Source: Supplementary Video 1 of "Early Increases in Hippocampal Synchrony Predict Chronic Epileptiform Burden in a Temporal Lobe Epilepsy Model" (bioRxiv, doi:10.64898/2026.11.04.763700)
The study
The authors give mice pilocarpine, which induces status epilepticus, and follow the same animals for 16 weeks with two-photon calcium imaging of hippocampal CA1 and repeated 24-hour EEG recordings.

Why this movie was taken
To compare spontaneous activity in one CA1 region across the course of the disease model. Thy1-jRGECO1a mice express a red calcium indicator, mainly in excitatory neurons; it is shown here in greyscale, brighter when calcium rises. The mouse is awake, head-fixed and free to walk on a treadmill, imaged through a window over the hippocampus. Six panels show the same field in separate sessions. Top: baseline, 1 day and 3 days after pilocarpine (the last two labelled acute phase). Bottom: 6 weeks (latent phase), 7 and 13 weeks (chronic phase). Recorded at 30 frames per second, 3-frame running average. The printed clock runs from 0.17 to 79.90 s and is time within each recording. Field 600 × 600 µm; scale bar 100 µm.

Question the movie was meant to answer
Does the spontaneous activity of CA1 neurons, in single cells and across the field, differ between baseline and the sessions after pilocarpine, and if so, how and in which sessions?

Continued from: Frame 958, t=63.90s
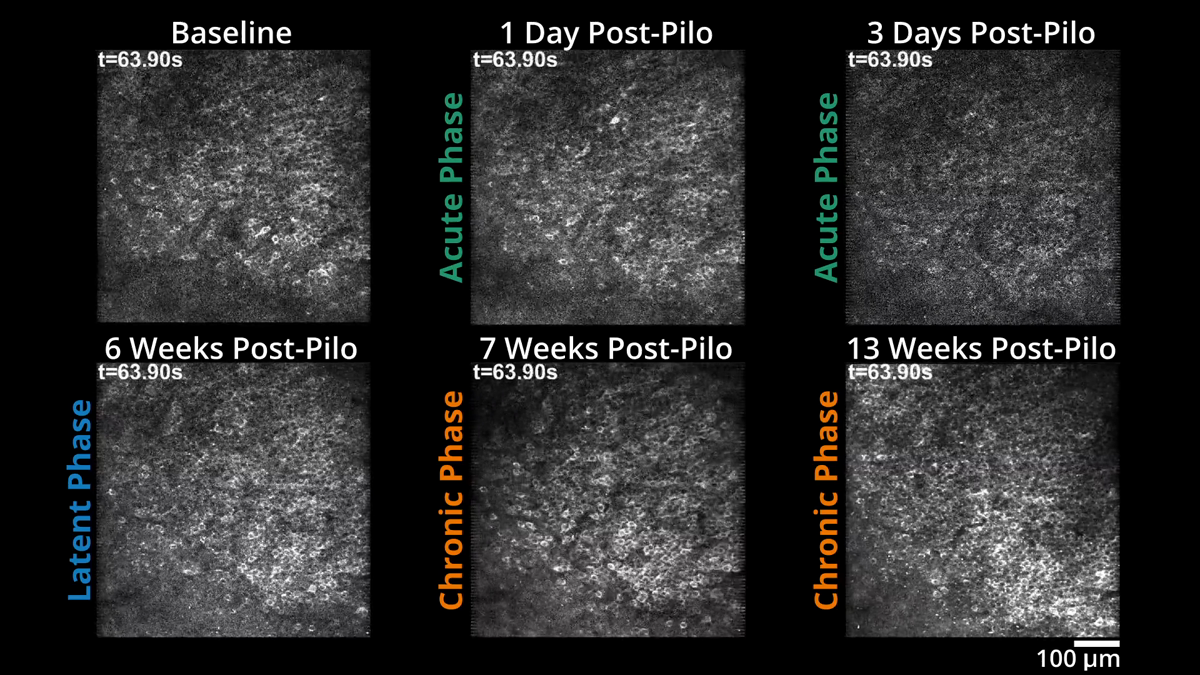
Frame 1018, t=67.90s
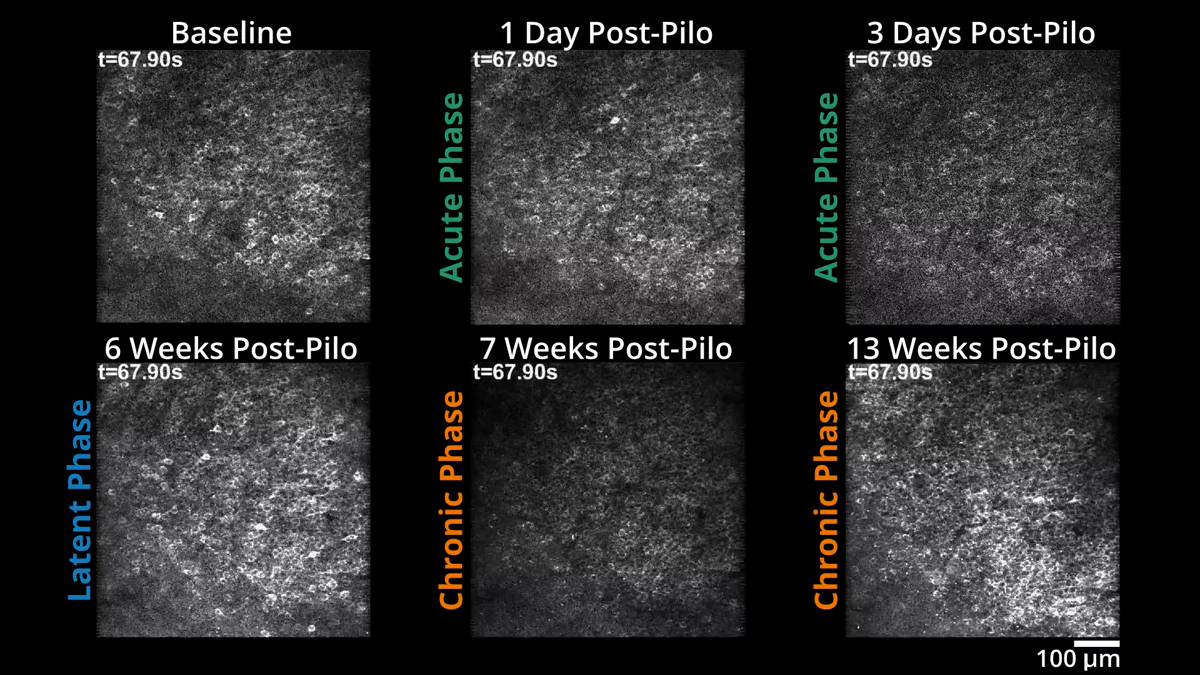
At baseline, the healthy CA1 circuit produces one of its widest brief co-activations: around 65.77 s about two fifths of the measured somata brighten by more than a quarter, strongly in a scattered minority, and the event is over within about half a second. The neuropil rises only slightly and most cells stay far below the bright ones. A sharp-wave-like ensemble held in check by inhibition fits, though without EEG this is a guess.

At 6 weeks, scattered somata and some processes brighten strongly by 67.37 s, and many separate cells remain bright at 67.90 s while others nearby stay comparatively dark. This involves fewer cells than the baseline event and lacks the uniform neuropil surge of the 7-week bursts, so nothing in it need be pathological.

At 7 weeks, pyramidal cells lose most of their burst calcium by 64.70 s and then stay quiet through 67.90 s. A few separate cells fire around 66.0–66.6 s and fade without igniting the layer, again suggesting that isolated firing is not enough.

At day 3, only a few individual cells fire strongly around 64.2–65.6 s, and the population stays at rest. Small groups keep changing at day 1; 13 weeks shows only individual changes.

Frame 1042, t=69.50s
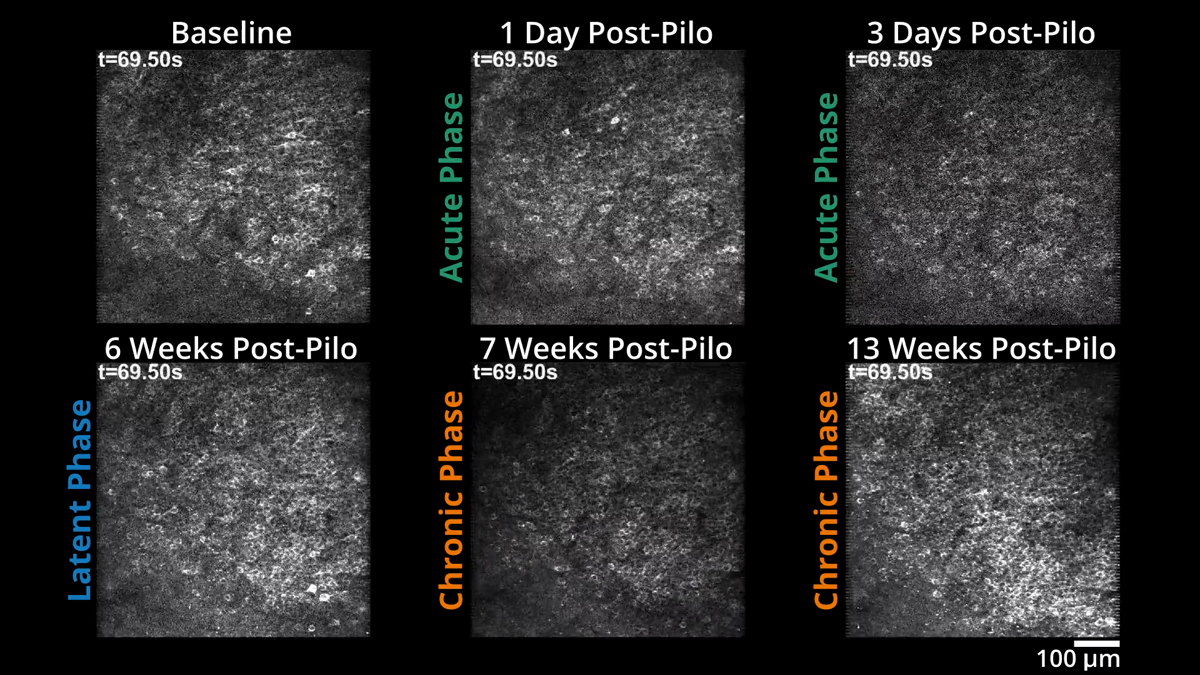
The 7-week CA1 population fires another compact burst. It goes from rest at 67.90 s to a field-wide surge by 68.17 s, and is nearly back to rest by 69.23 s. The cell-poor neuropil beside the layer is bright at 68.17 s and dims by 68.43 s, while the ringed somata stay strongly raised and fade through 68.97 s. This separates processes from cell bodies more cleanly than before and supports faster calcium clearance in thin dendrites and axons.

Day 3 neurons also burst: a few cells are bright at 68.17 s, the field surges at 68.43 s, and most calcium has cleared by 68.97 s. The near-coincidence with 7 weeks is chance, as these are separate recordings.

Baseline shows one of its broader co-activations: many scattered somata brighten by 68.43 s and thin out by 68.97 s. Its duration resembles the pathological bursts, so the clearer difference is recruitment, probably because intact inhibition spares the neighbours and much of the neuropil. At 6 weeks the ensemble fades by 68.70 s; day 1 and 13 weeks show only individual changes.

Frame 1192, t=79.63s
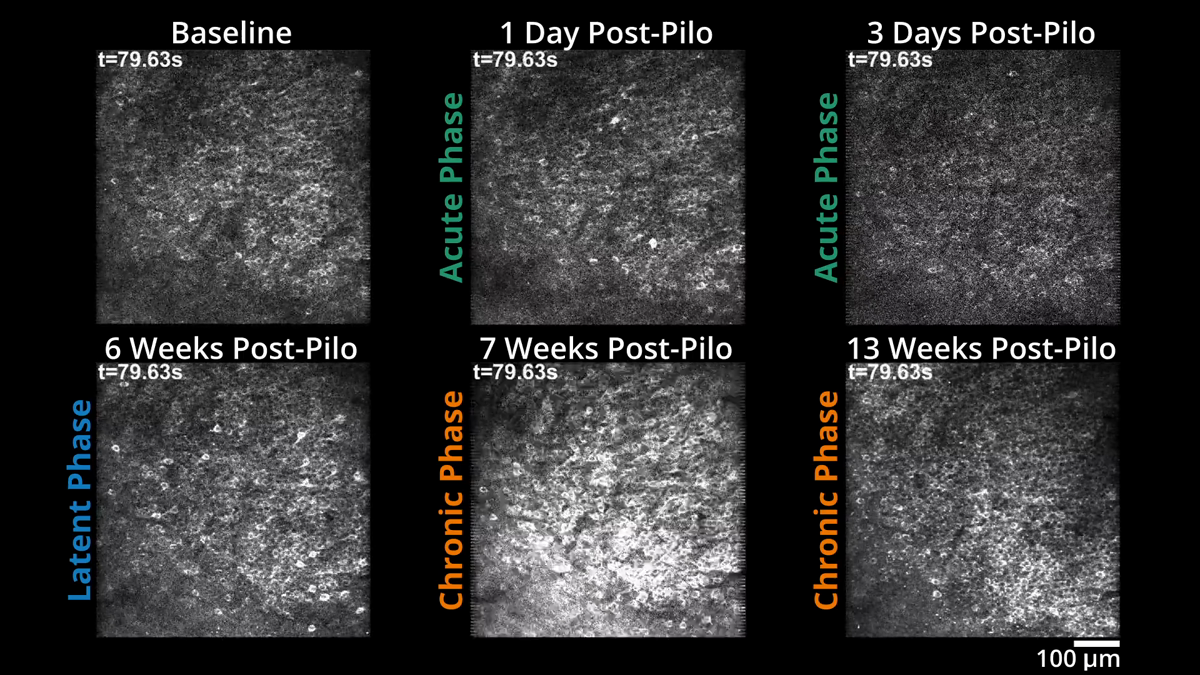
At 7 weeks, the CA1 population discharges three more times, with differing strength. A small burst at 70.70 s and a larger one at 73.23 s, about 1.7 and 2.1 times rest, each lift all measured somata. The cells then stay near rest for about 5 s, with a few separate cells firing from 77.90 s, before a full burst peaks at 79.50 s; calcium is still high across the field at 79.63 s. The strongest discharge follows the longest rest here, as recovery from the previous one would predict.

Day 3 neurons burst repeatedly, at 69.77 and 70.17 s, then at 72.03, 74.03, 76.70 and 78.57 s, nearly all somata joining each time. Scattered cells co-activate at 6 weeks around 78.17 s, about a quarter of the measured somata, and again by 79.63 s, and at day 1 around 78.0 s, but most neighbours stay out. Baseline subsets keep changing, then quieten.

Over the recordings, baseline activity is carried by single cells and brief scattered ensembles. Field-wide bursts recur at day 3 and 7 weeks, and one appears at day 1. Their absence at 6 weeks suggests that synchrony subsides, then returns, probably as inhibition recovers before circuits rewire. At 13 weeks even the widest co-activation stayed on the scale of baseline ensembles, so the chronic network is not always bursting, though 80 s in one animal cannot establish a trend.

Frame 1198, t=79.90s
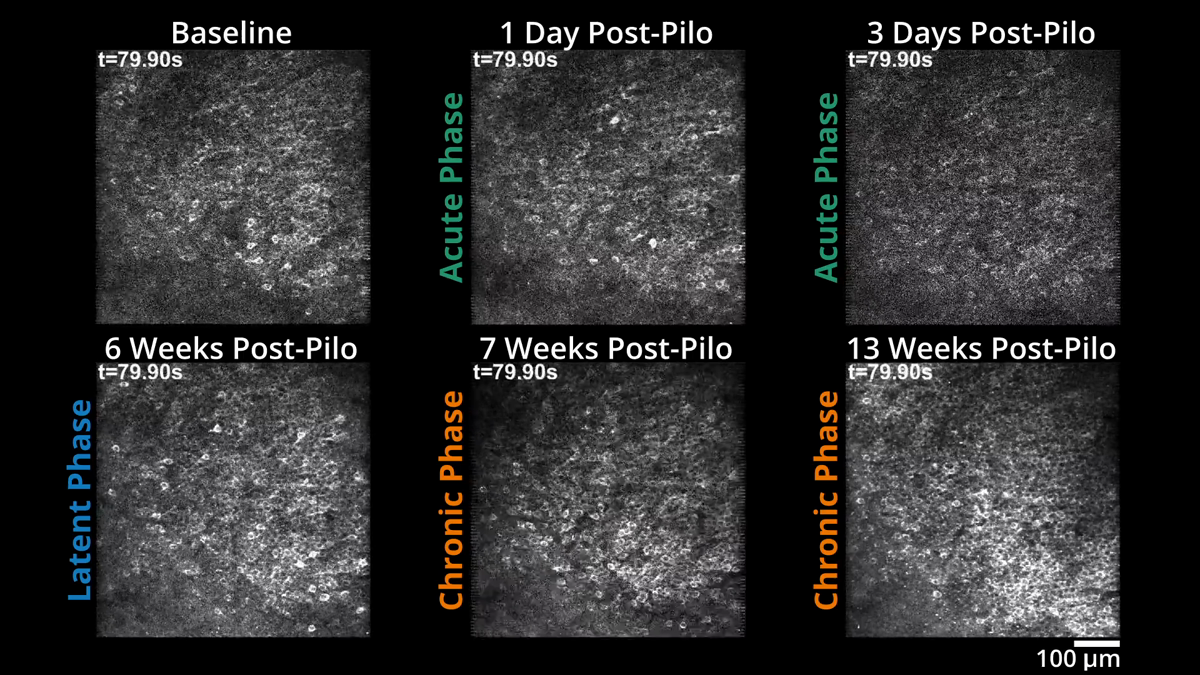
At 7 weeks, the CA1 population shuts its last burst down within about 0.4 s of its peak. Calcium drops first in the cell-poor neuropil beside the layer, already much dimmer by 79.77 s, while somata hold theirs longer and many rings still stand out at 79.90 s. This is the same order as in earlier bursts. So prompt a decline suggests that firing stopped almost at once, probably through afterhyperpolarization and surviving inhibition, and the burst has not grown into a seizure.

At 13 weeks, somata and neuropil brighten slightly across much of the field between 79.63 and 79.90 s, by about 7%. A co-activation like the one at 44.57–45.5 s may be starting, but the recording ends before it develops.

At baseline, about ten neurons fire together by 79.90 s while most of the layer stays out, again a sparse ensemble. Day 1, day 3 and 6 weeks change little.

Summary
CA1 pyramidal cells brighten when firing raises jRGECO1a calcium. At baseline, changing single cells fire, joined by brief scattered ensembles (3.10, 13.77, 30.17, 65.77, 68.57 s) in which up to about two fifths of measured somata brighten by more than a quarter, with little neuropil response. After pilocarpine, the layer can discharge as a unit. Day 1 shows one field-wide event (41.77 s). Day 3 shows over 30, varying from barely 1.2 to 2.5 times rest (strongest 9.10, 45.23 and 61.63 s), often clustered, with gaps from 0.4 to about 7 s. At 6 weeks, ensembles resemble baseline (3.90, 60.17, 78.17 s). At 7 weeks, 17 large bursts (2–3.5 times rest) recruit every measured soma, typically 4–5 s apart (extremes 3.2 and 8.9 s), with smaller population events between some of them (16.17, 25.77, 42.97, 47.63, 70.70 s). Each lasts about 0.4 s at half height. At 13 weeks, the widest co-activation (44.70 s) is on the baseline scale. Probably weakened inhibition and recurrent excitation let strong volleys recruit the layer; in resected human tissue, CA1 spikes vanish when CA3 input is cut (PMC3403594). No burst grew into a visible sustained seizure.

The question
For the network, yes. Repeated field-wide bursts at day 3 and 7 weeks, and one at day 1 (41.77 s), are absent at baseline. Baseline ensembles last as long as bursts; the difference is recruitment: nearly all somata and the neuropil against a scattered subset. At 6 and 13 weeks no field-wide burst occurs in the 80 s, so synchrony does not simply increase with time. Timing differs too: 7 weeks is loosely periodic, day 3 irregular and clustered. For single cells, only partly. Rates cannot be ranked, because resting brightness, noise and probably display scaling differ and cells were not matched across sessions. One field, without EEG, a saline control or locomotion data shown, cannot establish phase or cause.

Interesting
1. At 7 weeks, neuropil and somata rise together but neuropil calcium falls first (18.17–18.97, 68.30–68.97, 79.50–79.90 s); about 0.3 s after a peak, neuropil is near 0.25 and somata near 0.45 of maximum. Thin processes may clear calcium faster, or synaptic input may end before somatic firing. The order is fairly certain, the cause is not. Faster imaging of dendrites, labelled CA3 axons and somata, with local field recording, would separate these.

2. Isolated 7-week cells fire without igniting the layer (31.0–32.3, 50.6–52.4, 66.0–66.6 s), and some bursts start without visible lead-up (37.10, 46.03 s). Activity then rises across 600 µm within about 40 ms, close to the time needed to scan one frame, so a starting point or travelling wave cannot be resolved here. An outside volley may be the trigger. Moderately unsure. Silencing CA3 input optogenetically, or stimulating chosen CA1 cells holographically, would test it.

3. One day 1 neuron stays at least twice as bright as its surroundings throughout and shows no clear response even when the layer discharges (41.77 s), though it sits near the top of the display range. No such bright cell stands out at about the same place in the other sessions. It could be calcium-overloaded and injured, or bright for reasons unrelated to calcium; repeated firing seems less likely. Low confidence. Following the same cell across sessions, with a calcium-insensitive marker and degeneration staining, would distinguish these.

